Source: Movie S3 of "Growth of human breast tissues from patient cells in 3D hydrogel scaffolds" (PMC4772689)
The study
The authors take clusters of primary breast epithelial cells from patients' reduction mammoplasty tissue, seed them without stromal cells into a 3D hydrogel of collagen I, laminin, fibronectin and hyaluronan with insulin, EGF and hydrocortisone, and follow the structures (organoids) that form, using stains and time-lapse imaging.

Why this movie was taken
It is one of several time-lapse films made to look at how cells behave inside a living organoid. It is a single-panel, greyscale transmitted-light view with no fluorescent marker, so grey levels do not report any particular protein or cell type. The organoid had been grown for 8 days when filming began. The organoid core, ducts and surrounding hydrogel are the structures the authors refer to. Images were taken every 10 min and are played at 8 frames per second; some frames in the file are repeats. Red arrows on two ducts are the authors' annotations, not part of the sample. No clock or scale bar is visible in the frames supplied, and no hormone treatment is stated for this movie.

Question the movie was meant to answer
Do cells move within the organoid over the filming period, and if so, where and in what manner?

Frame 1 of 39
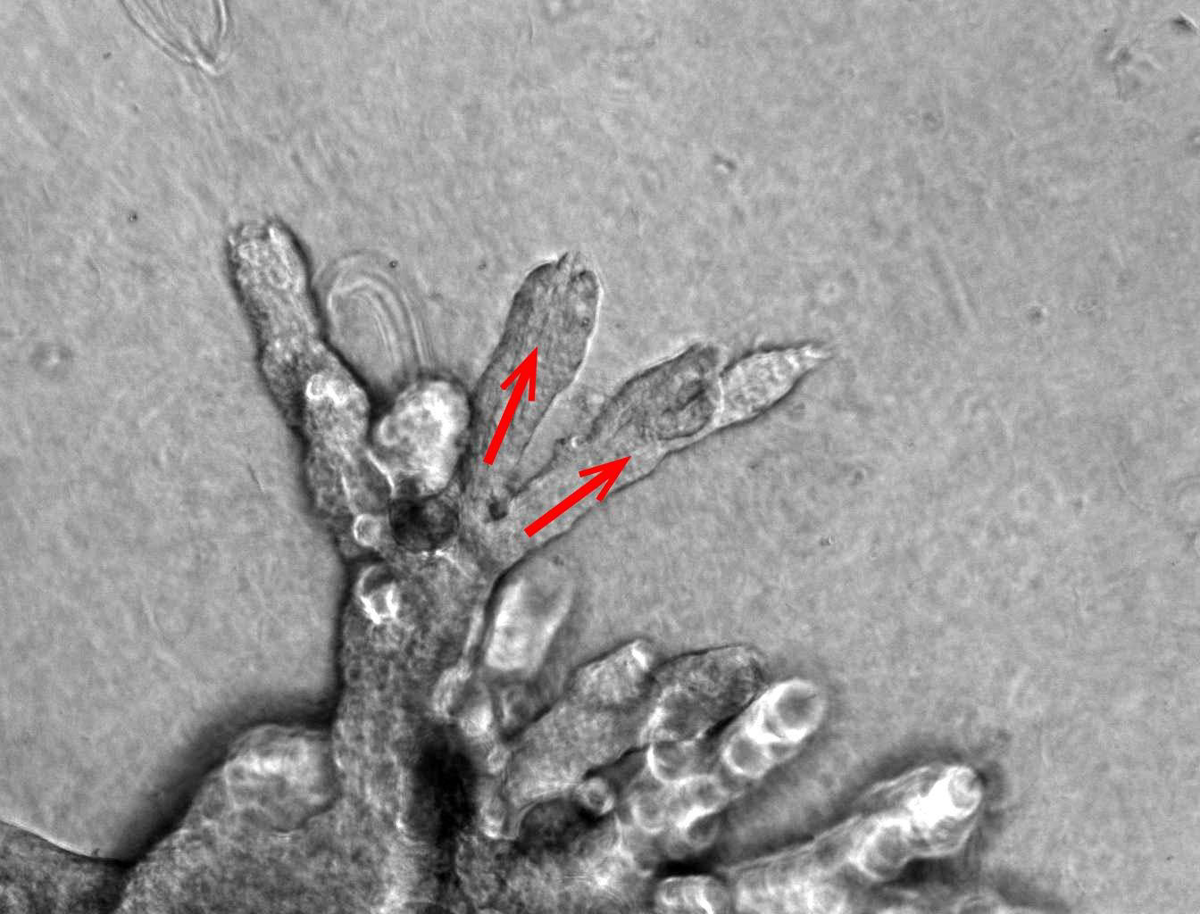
Human breast epithelial cells, freed from reduction mammoplasty tissue and grown for 8 days without stroma, have built a branched organoid in a hydrogel of collagen I, laminin, fibronectin and hyaluronan. A thick core gives rise to a broad trunk, which divides into several slender ducts reaching into the gel. In the mammary gland, luminal cells line ducts inside a contractile basal layer, and matrix contact through integrins, together with EGF and insulin, supports survival, growth and migration. Ducts can lengthen by cell division, by cells rearranging, or by cells travelling along the duct toward its tip; the film asks whether cells move inside the living organoid, and where.

The organoid is already well into branching: the trunk is packed with granular, cell-sized texture, and its ducts have smooth, continuous borders, suggesting the epithelium remains cohesive. One annotated duct ends in a blunt, broad tip; the other carries a side lobe and tapers to a point, probably where leading cells pull on or invade the matrix. Rounded, refractile bodies at the branch point could be out-of-focus buds or rounded cells. Without markers, luminal and basal cells cannot be told apart, and one frame cannot show movement; the authors' arrows indicate only where to look.

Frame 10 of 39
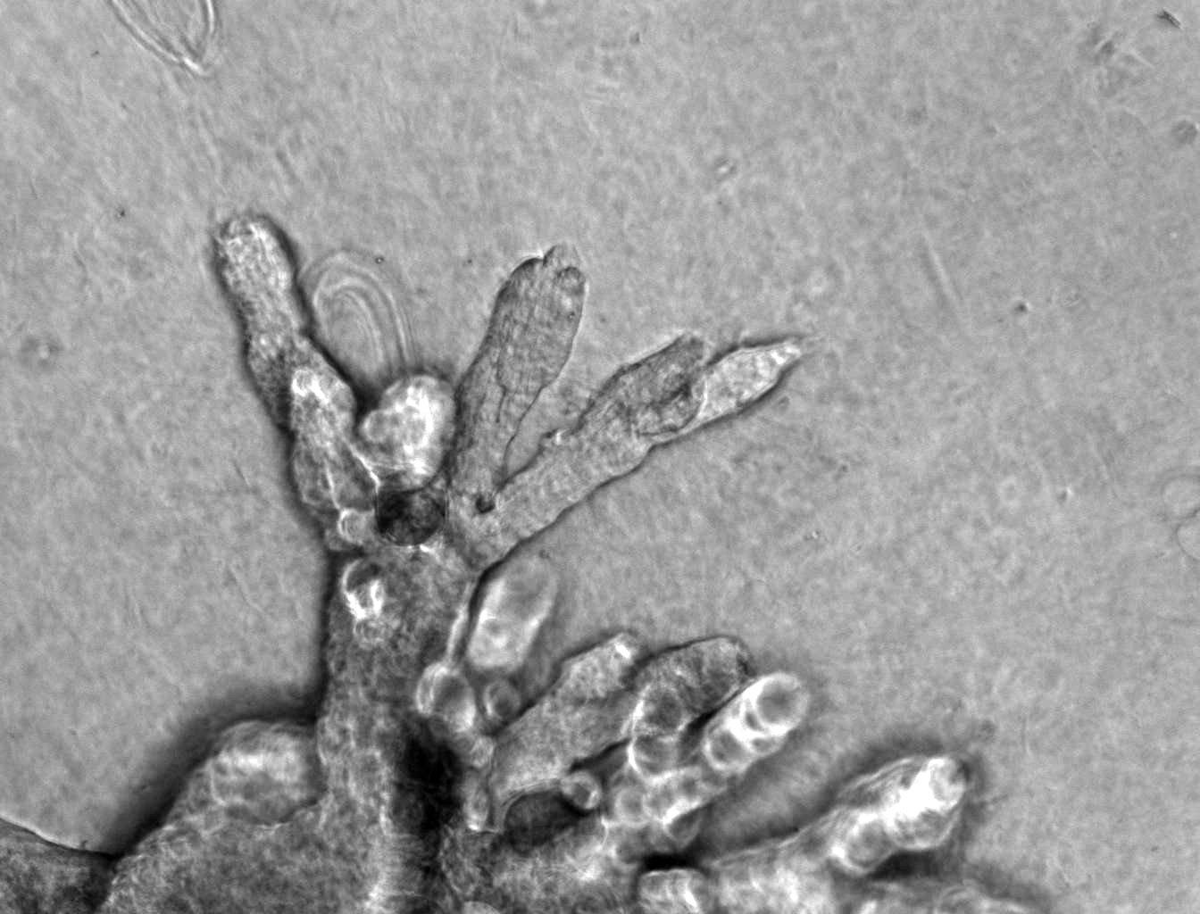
The organoid keeps its branching architecture while the cells in its ducts and beside its trunk are probably rearranging. The first image is held until just before this point, so the change represents the first new image, nominally one 10 min step, and it came with a slight change of focus.

Most of the displacement is shared with specks in the gel, so it is field drift rather than migration. Beyond that, the rounded bodies along the trunk's flank have changed outline: one now looks larger and clearer, with a separate round profile beside it. Cell rounding, swelling or bulging into the focal plane could each explain this. Inside the two marked ducts the granular texture has changed, and the blunt duct shows a sharper, notched edge near its neck, consistent with cells shifting within an intact epithelium. Neither tip clearly advances. A single step cannot match individual cells or establish tipward travel, so directed movement remains unproven.

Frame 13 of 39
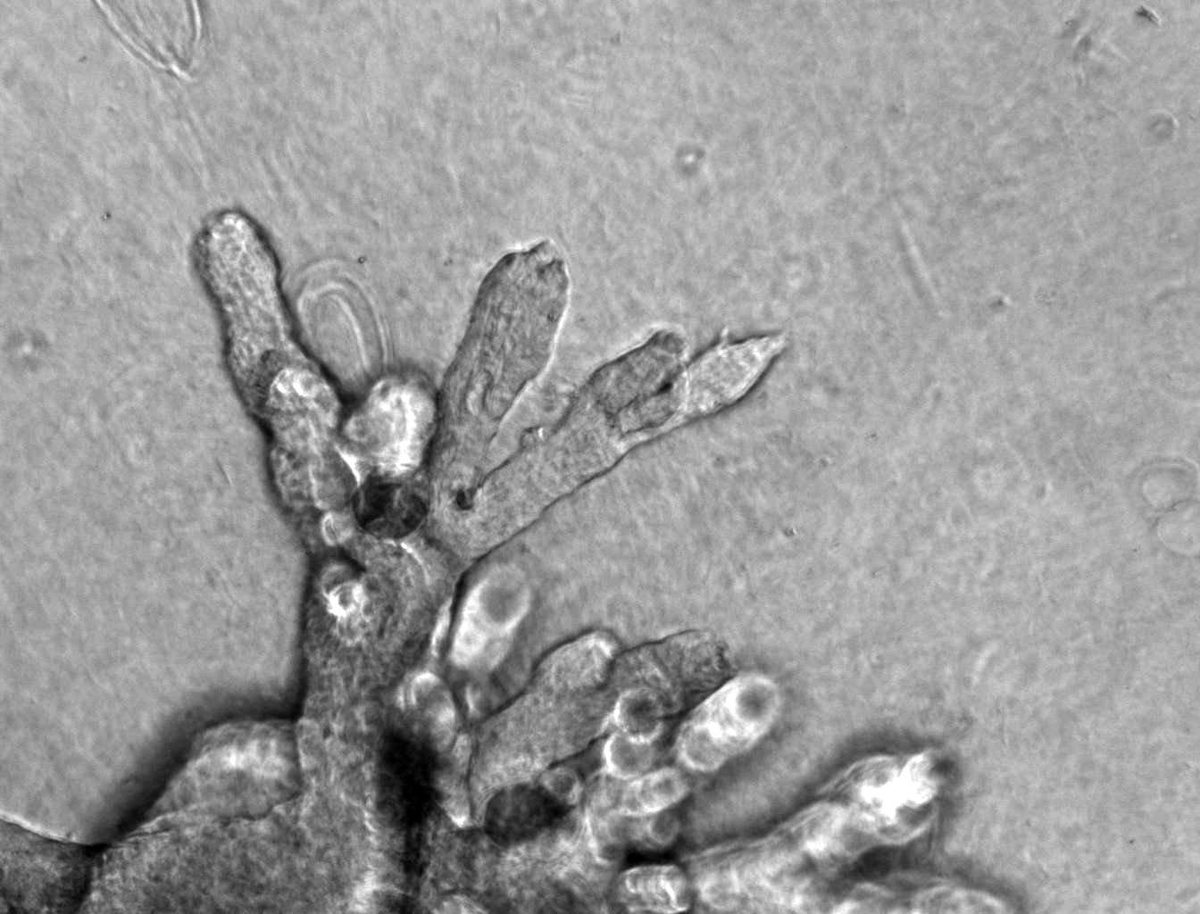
Cells inside the blunt duct appear to be moving toward its tip while the epithelium stays cohesive. Within 10 min the internal edge gives way to folded contours around a pale slit, and over the rest of this half hour the slit and the mid-shaft texture shift tipward together. The tip's front holds nearly still, so tissue is probably being packed into the end of the duct; the notch there becomes smoother. Focus is also drifting, which could exaggerate the shift, but the dark spot at the duct's base moves much less.

In the pointed duct, the side lobe rounds up and a darker cleft separates it from the tapered end. One short spike on the edge of that end, faint at the start, becomes distinct; it is probably a protrusion probing the matrix, of the kind actin drives in other epithelia, though it could be a fold. That tip does not clearly advance.

Below the branch point, the trunk shows curved, streak-like texture, a possible sign of cells aligning round the junction. The small round profile on the trunk's flank fades with focus, which weakens the idea of swelling or bulging.

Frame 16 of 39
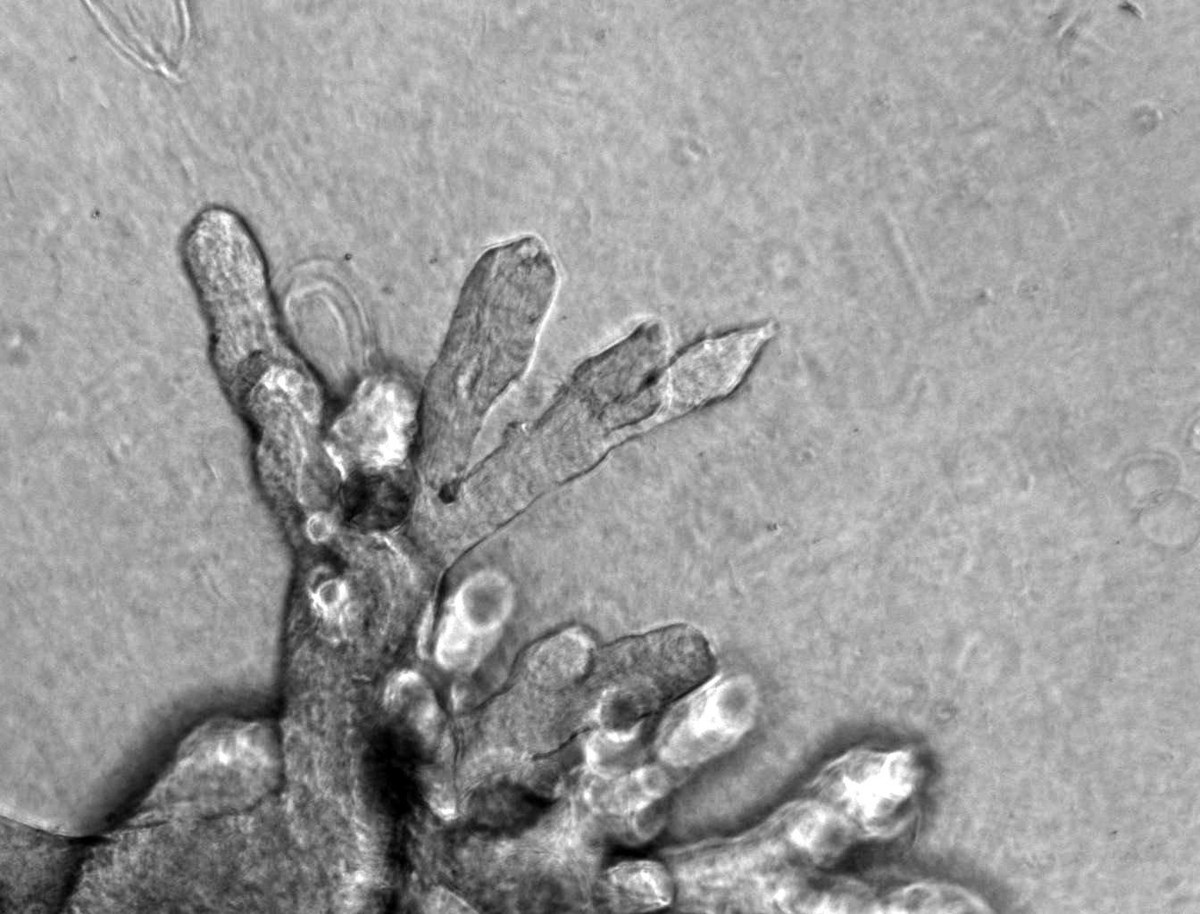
Cells in the blunt duct go on shifting toward the tip while the duct keeps its length. Over nominally 30 min the pale slit and the texture around it travel tipward by roughly 4 to 5% of the duct's length relative to the dark spot at its base, and the front hardly moves. That is what collective migration into a nearly stationary tip would look like; human mammary organoids in collagen show collective movement along branches that outpaces invasion, so cells jam at the tip (PMC10903482). The folded contours soften into fine streaks mostly along the shaft, probably elongated cells or their borders. The curved streaks below the branch point persist through the focus drift, which favours real alignment there but does not show flow.

The pointed duct's short spike becomes fainter but keeps its place, so withdrawal is uncertain, and the cleft beside the side lobe remains. Its tip shifts at most slightly. On a lower duct, a ragged end becomes smooth and rounded, as cell shuffling or a focus change might produce. Tissue movement is now traceable in the blunt duct, although single cells are not.

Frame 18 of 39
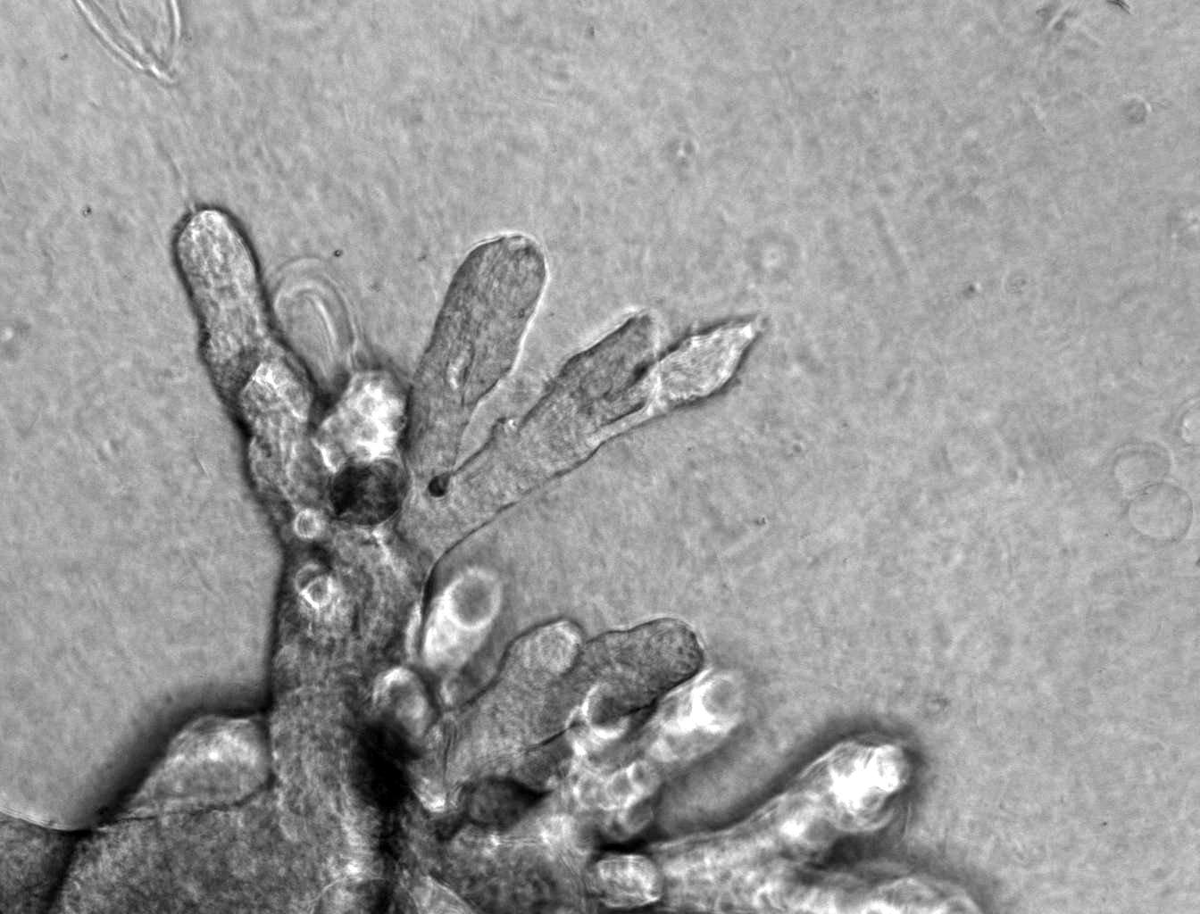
Tissue inside the blunt duct keeps edging tipward, more slowly, as the end of the duct fills out without lengthening. Over nominally 20 min the angular tip becomes a smooth dome whose front does not advance, while the pale slit moves a little farther from the base and closer to the tip. Cells arriving from the shaft could be rounding the tip out; relaxed cortical tension could produce the same shape. The fine streaks along the shaft blur back into granular texture, so individual cells still cannot be followed.

The pointed duct's tapered end becomes slightly narrower and more granular, and its tip sits marginally further back once drift is removed. This weakly suggests reduced pull on the matrix, but is close to the focus variation. The trunk's curved streaks and round flank bodies hold their places over this short interval, giving no evidence that a stream of cells from the trunk supplies the movement in the duct.

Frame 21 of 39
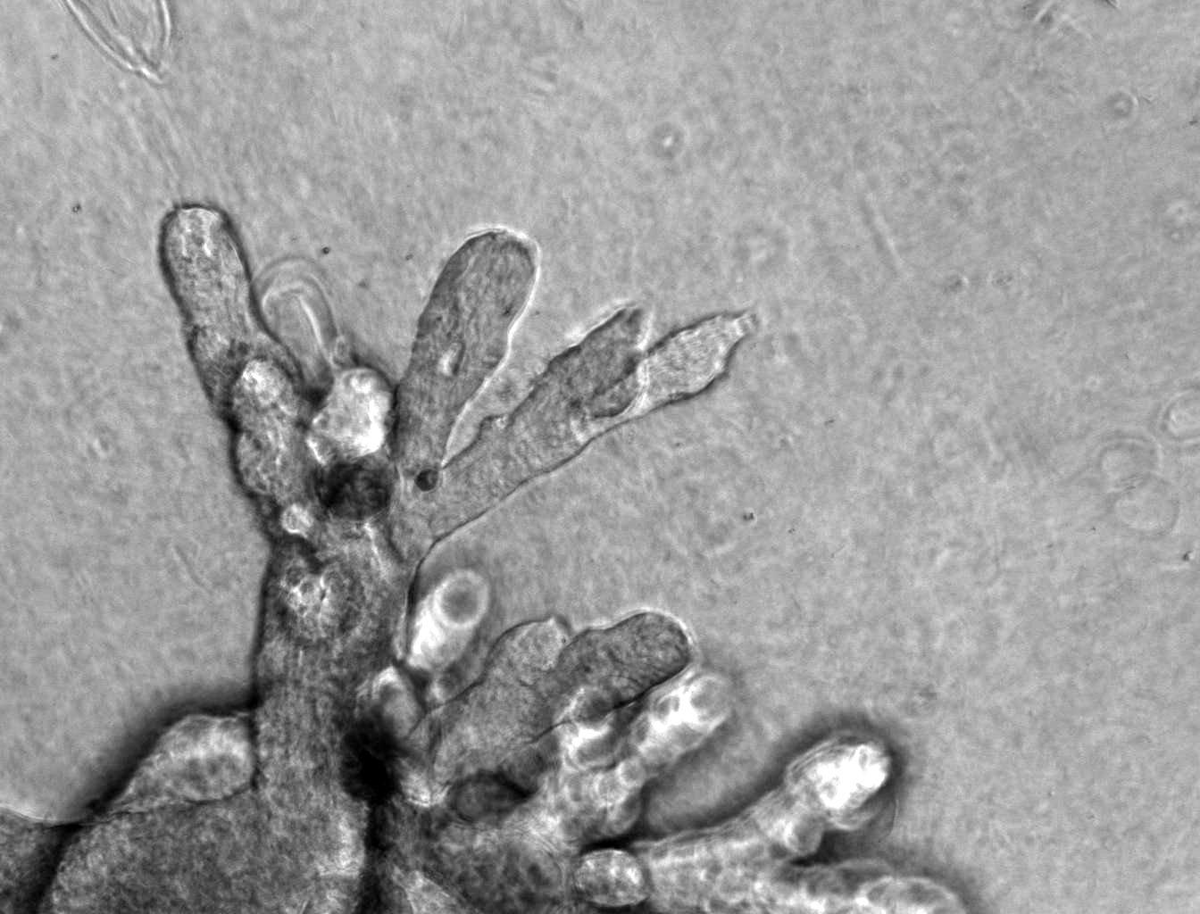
The blunt duct's internal drift is slowing, while cells at several duct margins change how they engage the gel over a nominal 30 min. The pale slit becomes shorter and more compact and still closes slightly on the tip, but it now barely gains distance from the base, and the domed front stays where it was. Cells packed against a tip that the matrix holds back would slow in this way, although a change of focus contributes.

On the lower duct, the rounded shoulder develops a small peak midway through the interval and keeps it, consistent with a local actin-driven protrusion, though a fold coming into focus could look similar. The pointed duct's sharp end becomes squared and slightly notched, and the fading spike on its edge is lost, so its leading cells are probably remodelling or withdrawing protrusions.

Faint strands beyond the unmarked upper duct become clearer and may be matrix fibres aligned by epithelial traction, although focus could reveal fibres already there. The flank bodies also gain internal outlines as focus changes, so these do not establish cell movement or division.

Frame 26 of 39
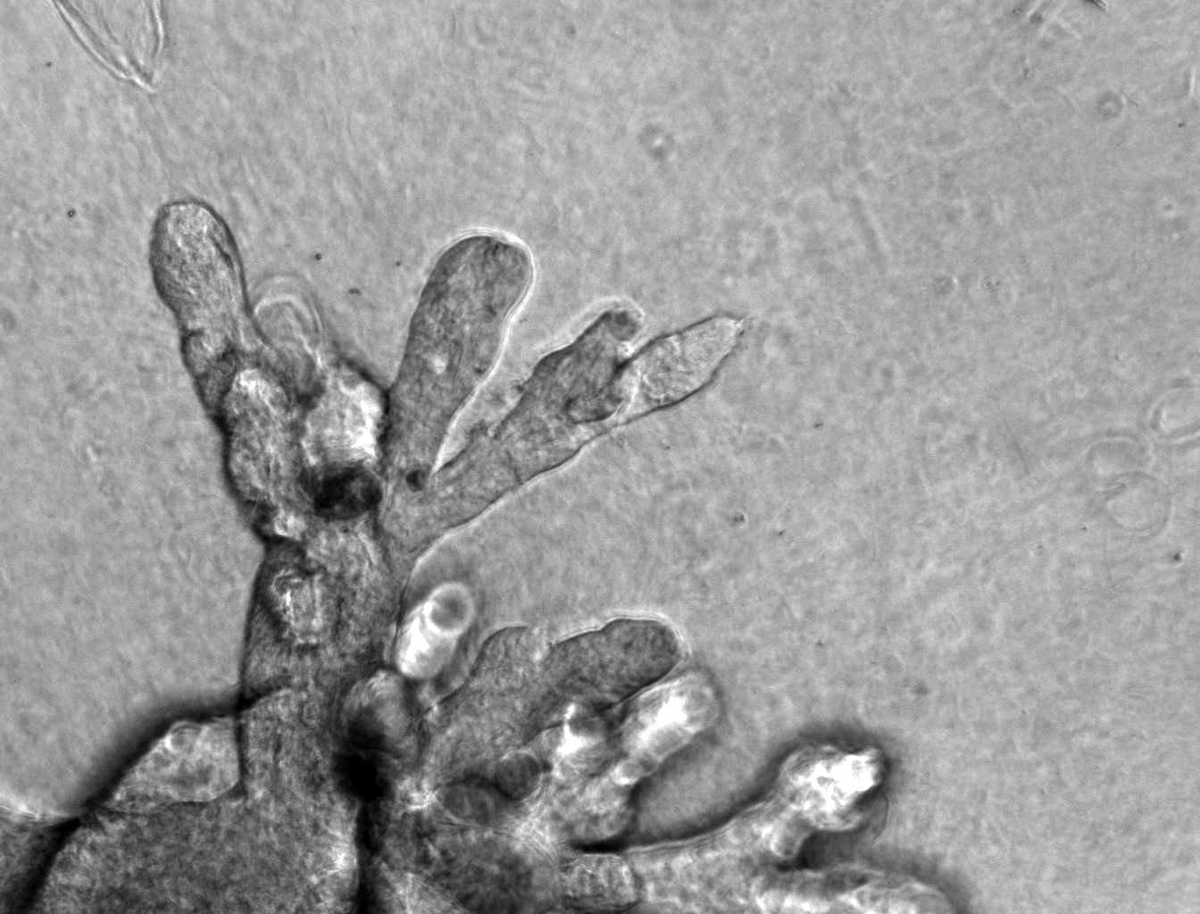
The tipward drift in the blunt duct has paused. Over a nominal 50 min the pale slit shrinks to a spot but holds its distance from both the duct's base and its tip, and the front does not advance. The shrinking is consistent with neighbouring cells closing a gap, or with a pocket turning in the optical plane. A pause is expected of cells crowded behind a slow tip; in similar human mammary organoids such pauses separate phases of outward and inward movement (PMC10903482), though no inward phase is clear here.

The pointed duct's squared end tapers again to a fine point with no clear advance, so its leading cells are probably cycling between probing and withdrawal. Its side lobe rounds into a small knob, with a sharper notch separating it from the tapered end, perhaps as cells there round up or tighten their cortex.

The lower duct's small peak flattens, so it was a short-lived protrusion or a fold passing through focus. The unmarked upper duct domes out slightly beyond its former flat end, a possible small advance, though focus also changed. Streaks in the trunk persist, but no cell can be followed into a duct.

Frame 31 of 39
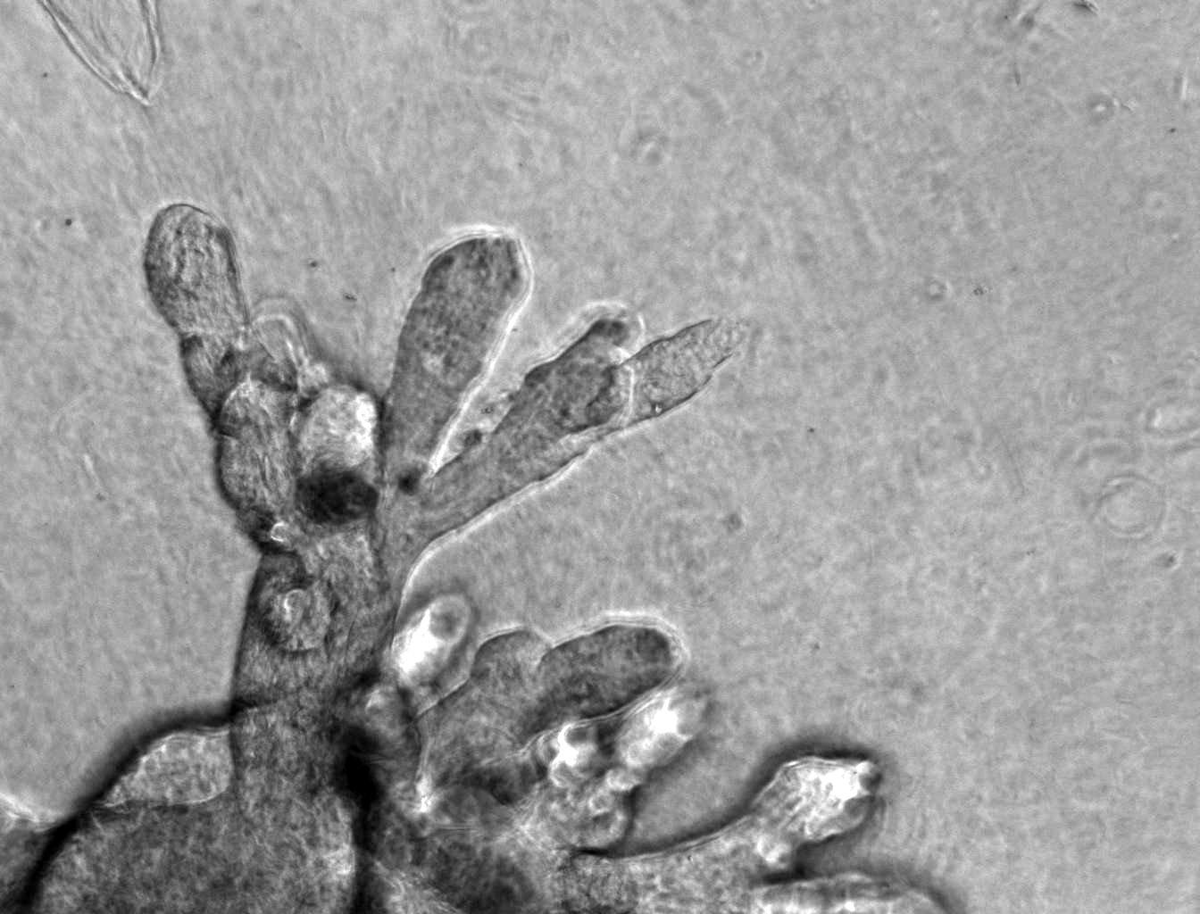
Tissue in the blunt duct resumes a slow tipward shift over a nominal 50 min. Its pale spot fades but moves about 2% of the duct's length away from the base, the surrounding texture moves with it, and the front now edges forward slightly too. Late in the interval the dome becomes flattened and angular again, so the tip keeps changing shape while cells move behind it; focus change limits how much of this can be called growth.

The pointed duct narrows toward its end, where the fine point becomes a frayed, indistinct margin, probably leading cells probing the gel again. Near its base, faint lengthwise streaks emerge, consistent with cells elongated along the duct, but no sustained flow toward the tip can be traced there. Small bumps along its inner edge become clearer and may be blebs or rounded cells.

Beside the unmarked upper duct, a translucent loop shortens quickly toward the branch point. It could be a matrix sleeve or gel fold drawn in by the epithelium, or a thin outgrowth retracting. The trunk's round body gains a ring-like outline gradually as focus shifts, so it is not evidence of division.

